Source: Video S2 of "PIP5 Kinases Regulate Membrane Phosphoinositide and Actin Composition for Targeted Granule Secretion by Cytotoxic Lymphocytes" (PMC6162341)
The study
The authors film mouse OT-I cytotoxic T cells (CTLs) meeting peptide-pulsed EL4 target cells, and examine membrane lipids, actin and granule secretion at the contact (immunological synapse).

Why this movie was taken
To follow different membrane lipids alongside F-actin. Red is Lifeact (F-actin) in the CTL; blue is the target cells' membrane-tagged TagBFP2. Green is an EGFP lipid probe, expected in this order: Tubby (PI(4,5)P2), PASS (phosphatidic acid), Osh2p-PHx2 (PI(4)P), Lactadherin-C2 (phosphatidylserine), Grp1-PH (PI(3,4,5)P3), NES-Bam32-PH (PI(3,4)P2). Clip boundaries and order are inferred, not labelled in the frames seen; a change of cell or a clock reset marks a new clip. Panels: merge, green, red. Live spinning-disc confocal at 37°C, stacks about every 12 s. The printed clock is min:s and probably restarts with each clip. Scale bar 3 µm.

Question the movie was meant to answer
Does the distribution of each lipid probe, and of F-actin, change where the CTL meets its target, and if so how and when?

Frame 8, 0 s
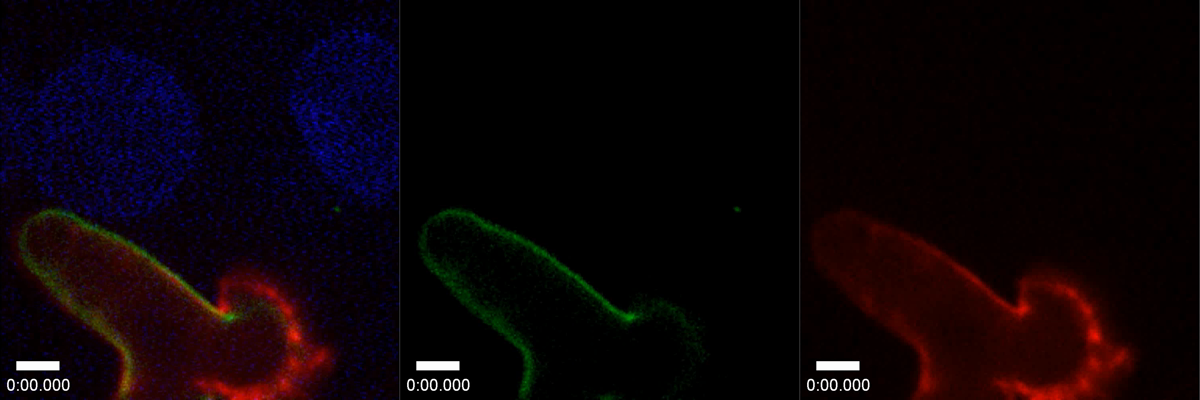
A cytotoxic T cell (CTL) crawls over target cells, probing them through its T cell receptors. When the receptors recognise peptide on MHC, the CTL stops and flattens against the target to form a synapse. In other work on CTLs, F-actin first accumulates across that contact, then clears from its centre, where the granules carrying perforin and granzymes later dock and fuse (PMC4448150). Membrane lipids help control this: PI(4,5)P2 recruits actin regulators and is the substrate that PLCγ cleaves to diacylglycerol and IP3, and that PI3K converts to PI(3,4,5)P3. The experiment asks whether each lipid and F-actin change together at the contact.

Here the CTL is polarised and probably still migrating or scanning. Lifeact is concentrated in a ruffled, lamellipodium-like lobe, whereas a long, smooth extension carries only a thin actin cortex. The probe, EGFP-Tubby reporting PI(4,5)P2, lines the extension's plasma membrane but is faint along the actin-rich lobe, so the two signals are not simply proportional. The extension's tip lies close to one rounded EL4 target, but neither flattening, actin build-up nor probe loss is evident there, so no mature synapse is visible. One frame cannot show which way the cell is moving, or whether that tip is a uropod or a probing protrusion.

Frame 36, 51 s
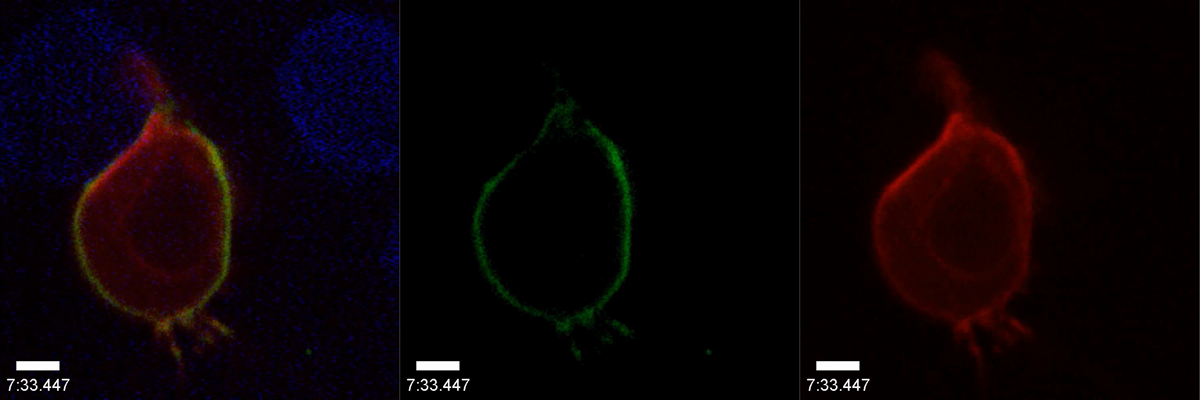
The CTL commits to the target and forms a synapse, losing PI(4,5)P2 and, slightly behind it, F-actin from the centre. The tip proves to be the site of engagement: a small Lifeact focus appears there by 1:20, a broad actin-rich protrusion by 2:13, and a flattened contact by 3:06. The opposite ruffled lobe shrinks to thin remnants, so actin assembly has shifted toward the target, probably under TCR signalling.

At 3:06 Lifeact and Tubby both span the contact. By 3:33 central Tubby is down to about 0.6 of the free-membrane level while Lifeact is still nearly twice the free cortex; at 4:00 Tubby is at about a quarter and Lifeact still slightly above the free cortex. By 4:27 both have gone from the centre, with F-actin bright at the margins. This order fits consumption of PI(4,5)P2 by PLCγ and PI3K weakening cortical actin, although images 27 s apart at one contact make the lead only suggestive.

From about 5:46 a thin Lifeact line reappears across the centre, while Tubby is undetectable until faint traces at 6:40. By 7:33 the CTL is rounder, Lifeact along its target-facing side exceeds the free cortex, and Tubby is back in patches at roughly half its level elsewhere. Cortical recovery is likely, though a changed focal plane could contribute, and actin evidently begins to return before PI(4,5)P2 is detectable.

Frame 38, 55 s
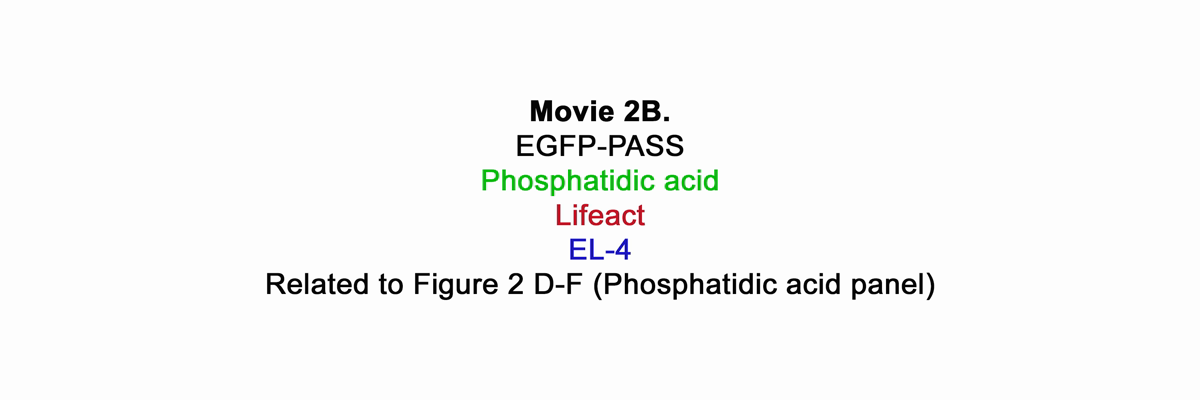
No cell is shown here: the first CTL's record has ended, and a title card introduces a new clip in which EGFP-PASS reports phosphatidic acid alongside Lifeact. The first CTL carried Tubby, so the central loss at its synapse reads as PI(4,5)P2 depletion. Whether that CTL would have rebuilt its whole contact or disengaged after 7:33 stays unresolved.

Phosphatidic acid probes a linked step. In other work on T cells, PLCγ cleaves PI(4,5)P2 to diacylglycerol, which diacylglycerol kinases convert to phosphatidic acid; phospholipase D also makes it, from phosphatidylcholine. Phosphatidic acid can in turn stimulate the PIP5 kinases that resynthesise PI(4,5)P2. PASS gain at the synapse would therefore suggest local production outpacing removal, whereas loss alongside F-actin would suggest reduced supply, faster consumption or displacement of the lipid.

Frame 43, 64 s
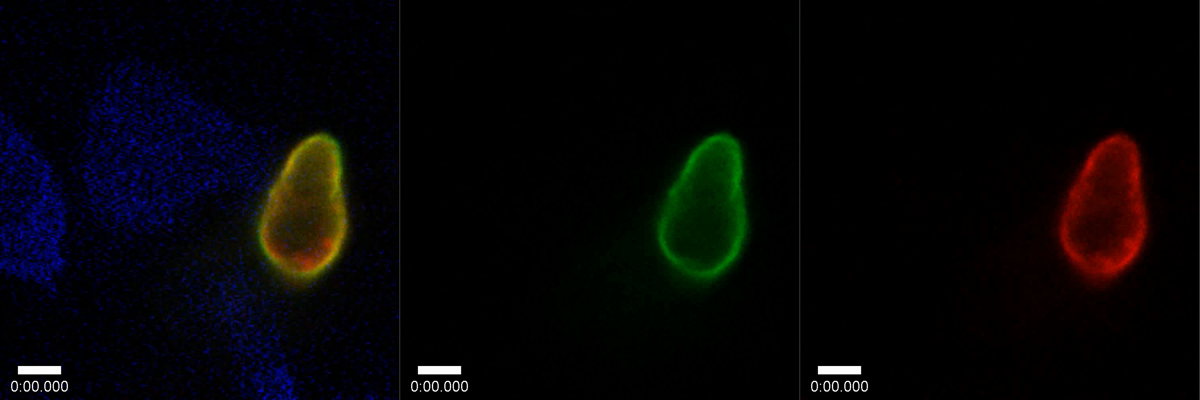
A new CTL, imaged at clip time 0:00, is polarised but has no visible mature synapse, so it gives the resting baseline for phosphatidic acid. PASS lines almost the whole plasma membrane, around both the tapered and broad ends, with only weak signal inside. This suggests that the CTL already holds phosphatidic acid at its surface before strong engagement, perhaps from phospholipase D or basal diacylglycerol kinase activity. A loss at the contact would therefore be as detectable as a gain.

Lifeact also outlines the cortex but thickens into patches just beneath the membrane of the broad end, where PASS shows no matching enrichment. Local actin assembly here thus does not require a visible rise in phosphatidic acid. The broad end is probably the leading edge and the tapered end the uropod, though one frame cannot show direction. EL4 cells lie alongside and near the broad end, but the CTL remains smoothly curved, with no flattened contact or central clearing.

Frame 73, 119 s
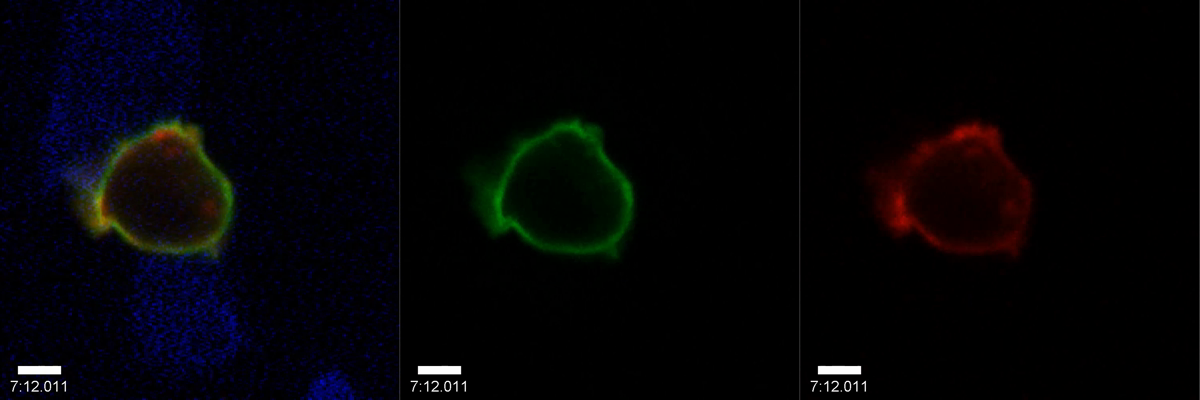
The CTL engages its target and clears F-actin from the contact centre, yet largely keeps phosphatidic acid there, separating this lipid from PI(4,5)P2. At 1:12 a small protrusion carrying both PASS and Lifeact points from the CTL's flank toward an EL4 cell. By 2:24 the cell has pushed a lobe against it through a narrow neck, with Lifeact heaped along the target-facing edge. By 3:12 the contact has flattened, and Lifeact is bright at its margins but only about half the free-cortex level between them. The rear lobe is drawn in by 4:24, probably by cortical contraction.

PASS along the contact dips to about two-thirds of the free-membrane level at 3:36, returns to about four-fifths by 4:00, and matches the free membrane by 7:12. Central Lifeact stays at half to two-thirds of the free cortex until about 6:00; by 7:12 it nearly equals it, largely because the cortex elsewhere has thinned, so recovery is uncertain. Diacylglycerol kinase or phospholipase D probably sustains phosphatidic acid, which alone evidently does not maintain cortical actin.

The earlier guess that the broad end was leading looks wrong: engagement began at the flank, and that end trailed.

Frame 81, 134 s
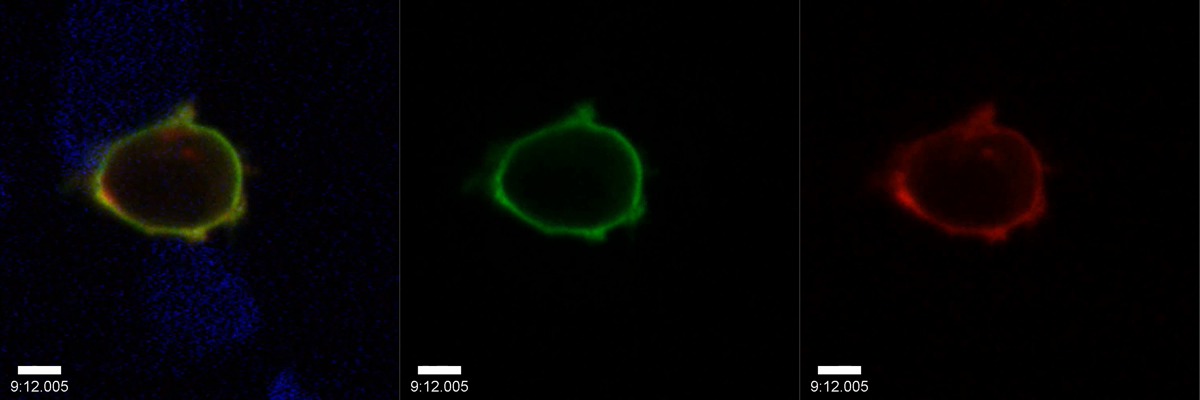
The CTL keeps its grip on the target while its cortex relaxes into a smoother, rounder form, and phosphatidic acid still lines the contact. The thick Lifeact heap at the upper margin shrinks by 8:00 to a narrow protrusion, and the step at the lower margin is smoothed away by 8:48. Lifeact remains strongest at that lower margin but otherwise forms a more even rim, including on the side away from the target. Less actin is probably being driven into the synapse edge as early, protrusive signalling subsides. Lifeact between the margins is modest, so central recovery is not clear.

PASS is continuous throughout, though by 9:12 it is somewhat dimmer along the contact than on the opposite membrane. This suggests mild reduction rather than depletion, although contact tilt could contribute.

A small internal Lifeact spot near the rear at 7:12 seems to move inward by 8:00 and then persists. It could be endosomal or centrosomal actin, but no granule or centrosome marker is present to tell.

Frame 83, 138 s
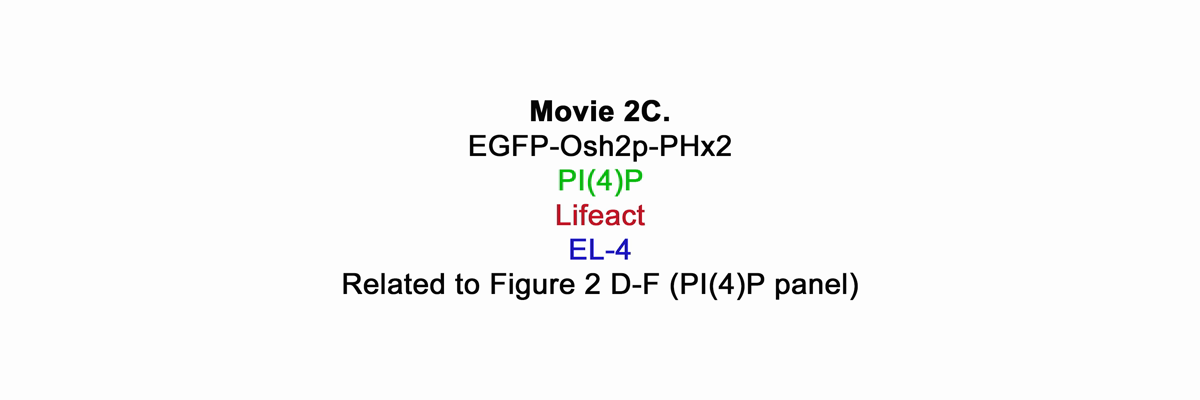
No cell is shown here: the phosphatidic acid record has ended with the CTL still against its target, leaving it unresolved whether F-actin would have returned to the contact centre. A title card introduces a clip in which EGFP-Osh2p-PHx2 reports PI(4)P alongside Lifeact, confirming the expected probe order.

PI(4)P is the step before PI(4,5)P2. In other cells, PI4KIIIα makes it at the plasma membrane and PIP5 kinases phosphorylate it to PI(4,5)P2. This clip can therefore help to locate the cause of the PI(4,5)P2 loss seen in the first CTL. If PI(4)P stays at the synapse while F-actin clears, precursor is available, and the loss would lie in reduced PIP5 kinase activity or in consumption by PLCγ and PI3K. If PI(4)P falls too, reduced supply, drain into resynthesis or wider membrane remodelling become plausible. The probe can also bind PI(4,5)P2 to some degree, so a modest dimming would be ambiguous.

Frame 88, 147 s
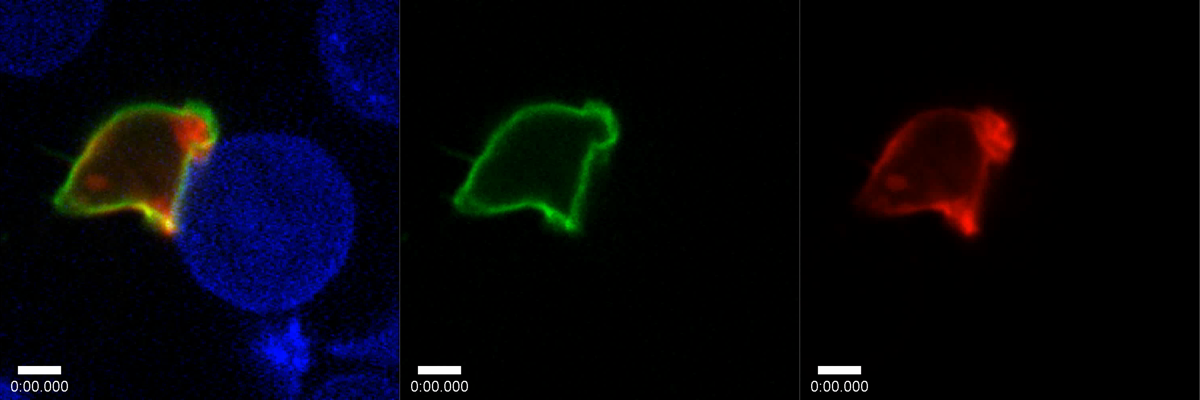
This CTL already has a flattened synapse against an EL4 cell at clip time 0:00, but has not yet cleared F-actin from its centre. Lifeact is heaped in a ruffled lobe at one margin and a smaller focus at the other, so actin assembly is probably still pushing or anchoring the synapse edge. Between them it is much weaker than at the margins, yet about as strong as in the free cortex. First contact was missed, but this frame gives a baseline before any deep clearing.

Osh2p-PHx2 lines the contact continuously, at close to its level on the remaining membrane. PI(4)P is therefore still available at this engaged but actin-covered contact, and a later fall should be detectable, although there is no pre-contact baseline in this cell.

The tapered rear trails a thin, probe-lined strand without evident Lifeact, probably a retraction fibre from migration. A Lifeact spot sits near that rear, away from the synapse; its identity is unknown.

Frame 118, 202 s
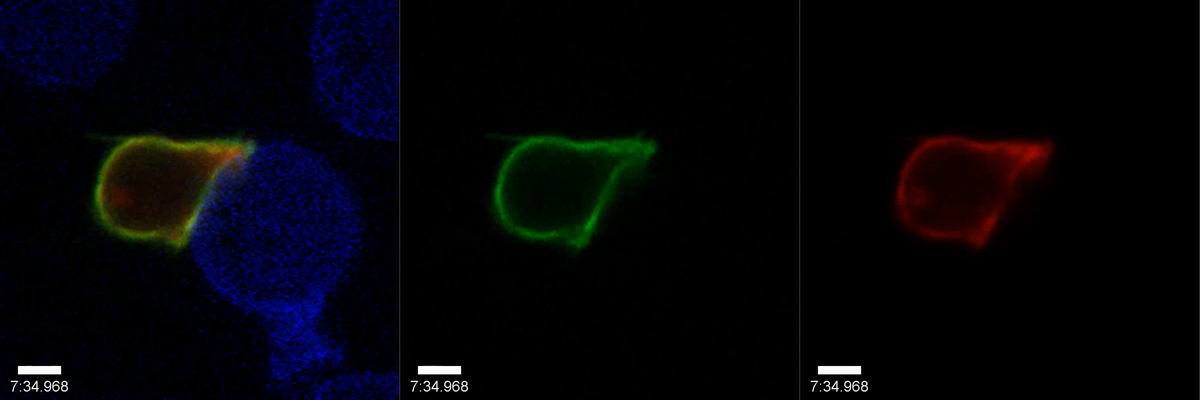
The CTL clears F-actin from its synapse while PI(4)P falls there too, then both return together. By 1:16 the rear has rounded up and the front cups the target, with Lifeact packed into both margins and no cortical peak above cytosol at the centre. Osh2p-PHx2 has dropped over the same interval to about two-fifths of the free-membrane level, and it stays low, though traceable, at 2:31. PI(4)P is therefore partly depleted rather than simply retained: less precursor may limit PI(4,5)P2 resynthesis, alongside PLCγ consumption and the departure of PIP5 kinases described in CTLs (PMC6470250). The probe's weak PI(4,5)P2 binding could explain some of the dimming.

By 3:47 Osh2p-PHx2 is back to about three-quarters, and Lifeact again spans the contact at the free-cortex level. By 5:03 both match the free surface, and Lifeact exceeds it at 5:28. In other CTL work, actin recovers after secretion (PMC4448150). By 6:19 the marginal heaps have shrunk and a thin rim remains, but Lifeact has thinned again at the centre by 7:34. Contact tilt could contribute to that last appearance.

The internal Lifeact spot, visible intermittently, stays rearward, so it is probably not a synapse-docked centrosome. The target shows no blebbing.

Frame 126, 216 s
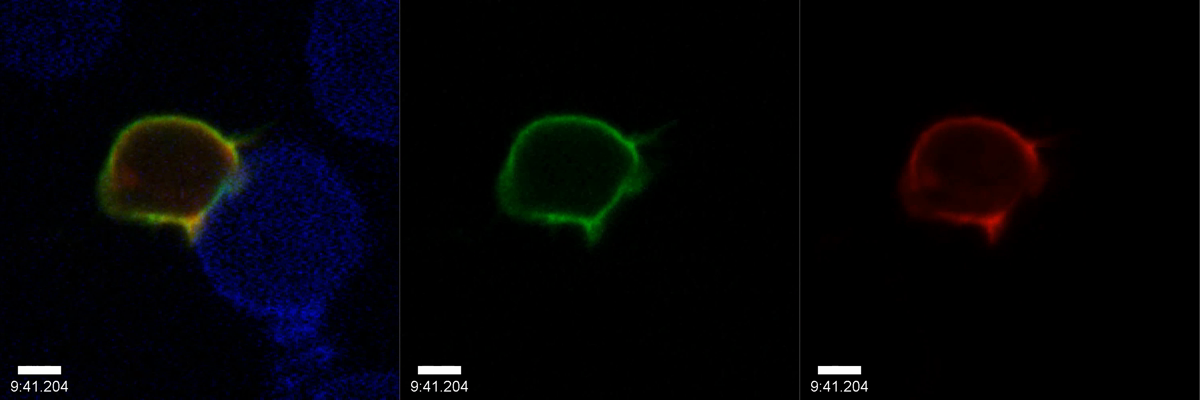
The CTL stays attached but draws in its spread edge and rounds up, with PI(4)P still on the contact. The long upper flange that gripped the target at 7:34 is mostly withdrawn by 8:25, leaving a shorter contact under a domed cell body, probably through cortical contraction as edge-driving actin assembly subsides.

Lifeact is concentrated at the two margins and is low between them from 8:25 to 9:41. The actin rim I read earlier as cortical recovery was therefore transient, or partly due to contact tilt. Osh2p-PHx2 is dimmer there than on the free membrane but continuous, so PI(4)P is at most partly reduced while actin is sparse.

Thin spikes carrying probe and Lifeact appear at the upper margin by 9:15 and a small point at the lower margin by 9:41. They could be filopodia or retraction fibres. The internal Lifeact spot remains rearward, and the target shows no blebbing.

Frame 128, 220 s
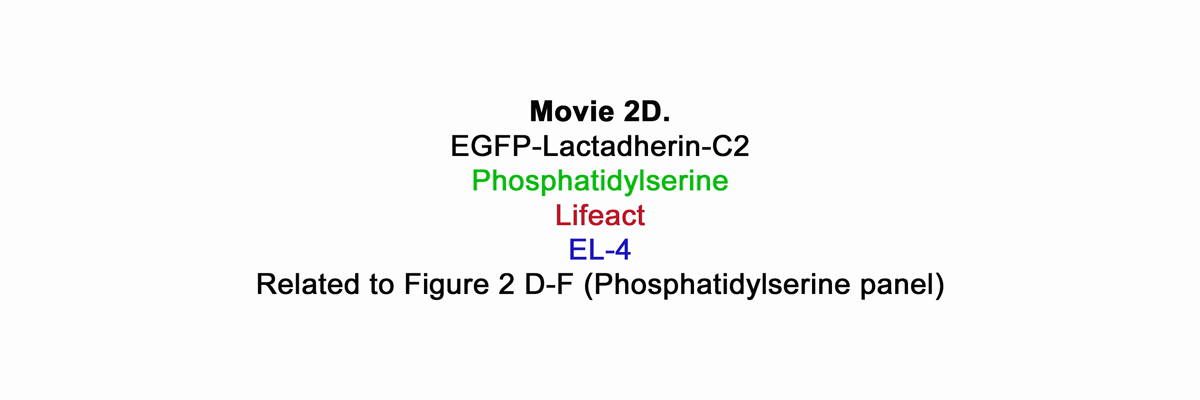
No cell is shown here: the PI(4)P record has ended with the CTL still attached and F-actin sparse across the contact, so lasting cortical recovery was not captured. A title card introduces a clip in which EGFP-Lactadherin-C2 reports phosphatidylserine alongside Lifeact, again in the expected order.

Phosphatidylserine tests whether lipid loss at the synapse is selective. It is abundant in the plasma membrane's inner leaflet, where flippases keep it, and neither PLCγ nor PI3K uses it as substrate. If it remains while F-actin clears, the PI(4,5)P2 loss in the first CTL is unlikely to reflect a general shortage of inner-leaflet lipid or poor probe access. It would also show that this anionic lipid alone cannot hold cortical actin. Loss would instead suggest wider remodelling, such as scrambling to the outer leaflet, which a cytosolic probe cannot reach. In other cells phosphatidylserine also lines endosomes, so some internal signal would be expected.

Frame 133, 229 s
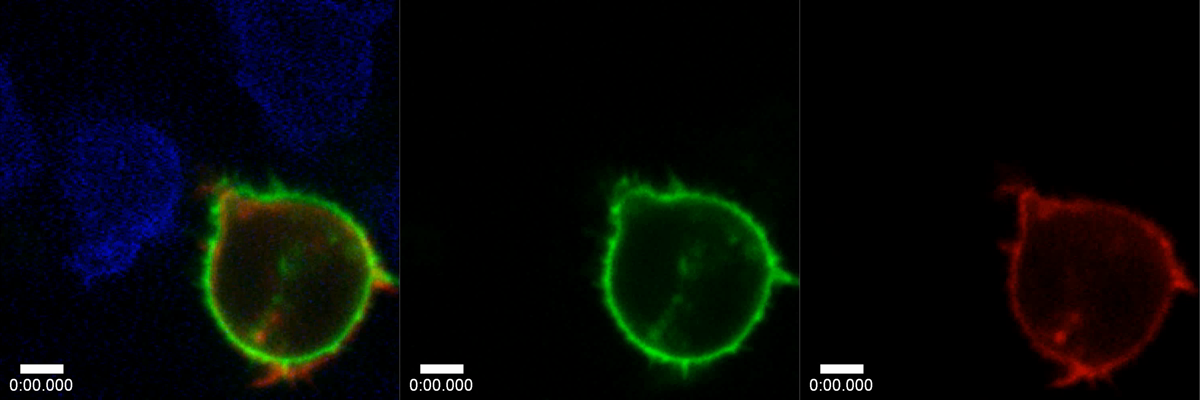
This CTL has not yet formed a synapse at clip time 0:00, so it provides a resting baseline for phosphatidylserine. The cell is nearly round, and dark space still separates most of it from the nearest EL4 cell. Lactadherin-C2 lines the whole plasma membrane, including its small spikes, as expected if flippases hold phosphatidylserine in the inner leaflet. A later loss at the contact should therefore be detectable.

Lifeact forms a thin cortex with denser tufts at three separate sites, so actin assembly is not yet focused on one target. The ruffled corner nearest the EL4 cells is probably a probing protrusion and a candidate for first engagement, though a single frame cannot show whether it is advancing.

Weaker Lactadherin-C2 spots inside the cell, some strung in a line toward the membrane, are probably endosomes. A Lifeact spot lies near the end of that line, making endosome-associated actin plausible here, but neither structure has an identifying marker.

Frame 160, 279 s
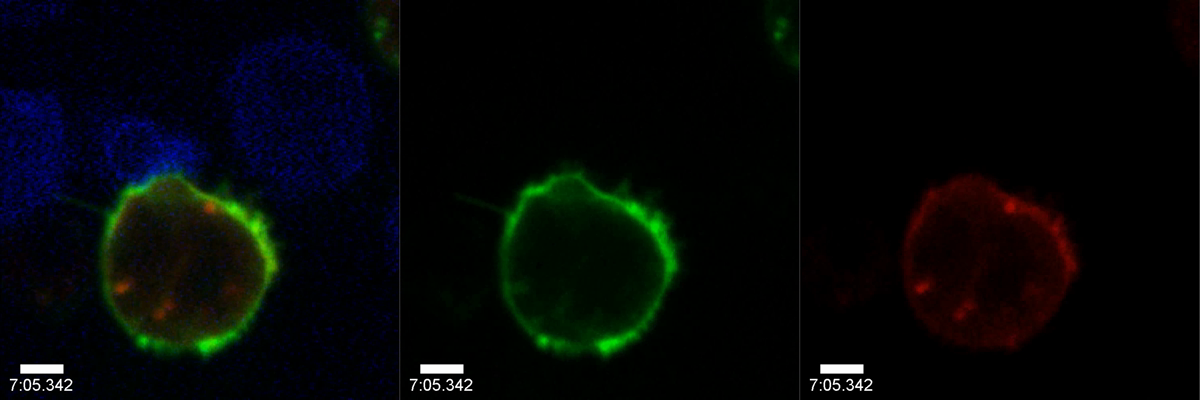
The CTL engages through its ruffled corner, as suspected, and clears F-actin from the synapse while phosphatidylserine stays on the contact. By 0:53 that side has thrown out Lifeact-rich folds against the target. By 2:12 the CTL cups the target, with Lifeact low across the contact and strongest at the two margins by 3:33. Lactadherin-C2 dims there to between a half and four-fifths of the free membrane but remains traceable, and lines the contact clearly by 7:05. PI(4,5)P2 loss in the first CTL is thus unlikely to reflect general loss of inner-leaflet lipid, and phosphatidylserine alone does not hold cortical actin.

Brighter probe at the rear partly reflects wrinkled membrane, conspicuous at 2:12 with little Lifeact, probably slack gathered as the body moves forward. A diffuse internal Lactadherin-C2 patch lies nearer the contact at 2:12, possibly endosomes travelling with the centrosome; the Lifeact spots stay mostly rearward.

The target's profile becomes small and rounded by 1:46, and a bright, irregular membrane lobe appears beside the CTL's arm from about 3:06 and persists. This could be shrinkage and blebbing, but a changed slice or a membrane fold is possible and no death marker is present.

By 7:05 the marginal actin has subsided and the CTL has rounded, still attached. Contact Lifeact has risen to the level of the now dimmer free cortex, so partial recovery is likely.

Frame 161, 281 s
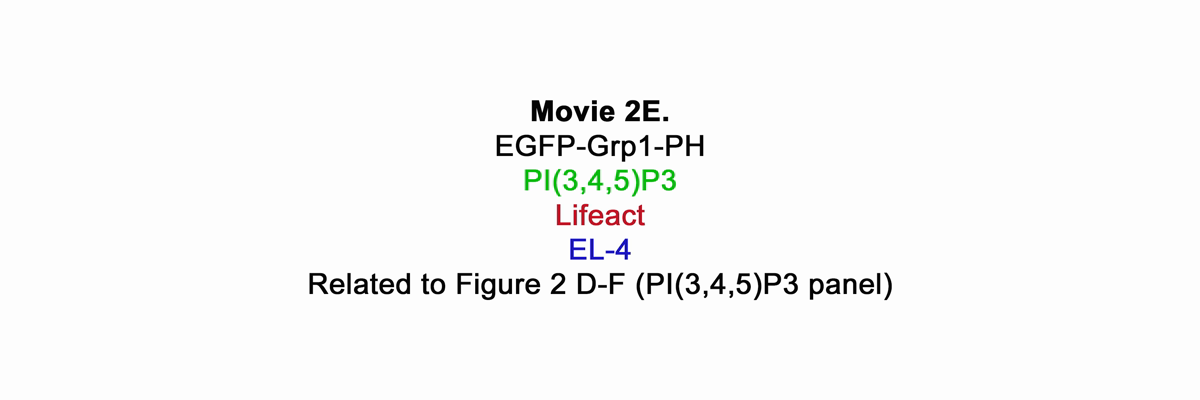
No cell is shown here: the phosphatidylserine record has ended with the CTL still attached, and lasting recovery of central F-actin was not captured. A title card introduces a clip in which EGFP-Grp1-PH reports PI(3,4,5)P3 alongside Lifeact, so the expected probe order still holds.

The question now shifts from lipids that persist at the synapse to a product of PI(4,5)P2. In other T cells, PI3K makes PI(3,4,5)P3 where receptors signal, while PTEN and SHIP-1 remove it, so most of the probe should be cytosolic at rest and move to the membrane on engagement. Gain at the contact would show that PI3K is active there and could contribute to PI(4,5)P2 loss, although PLCγ may consume more.

Its pattern also matters for actin: PI(3,4,5)P3 can drive Rac through DOCK2, favouring assembly, yet in phagocytes it recruits Rho-family GAPs that help clear actin. Enrichment at the margins would fit the first role; persistence across an actin-poor centre would be compatible with the second.

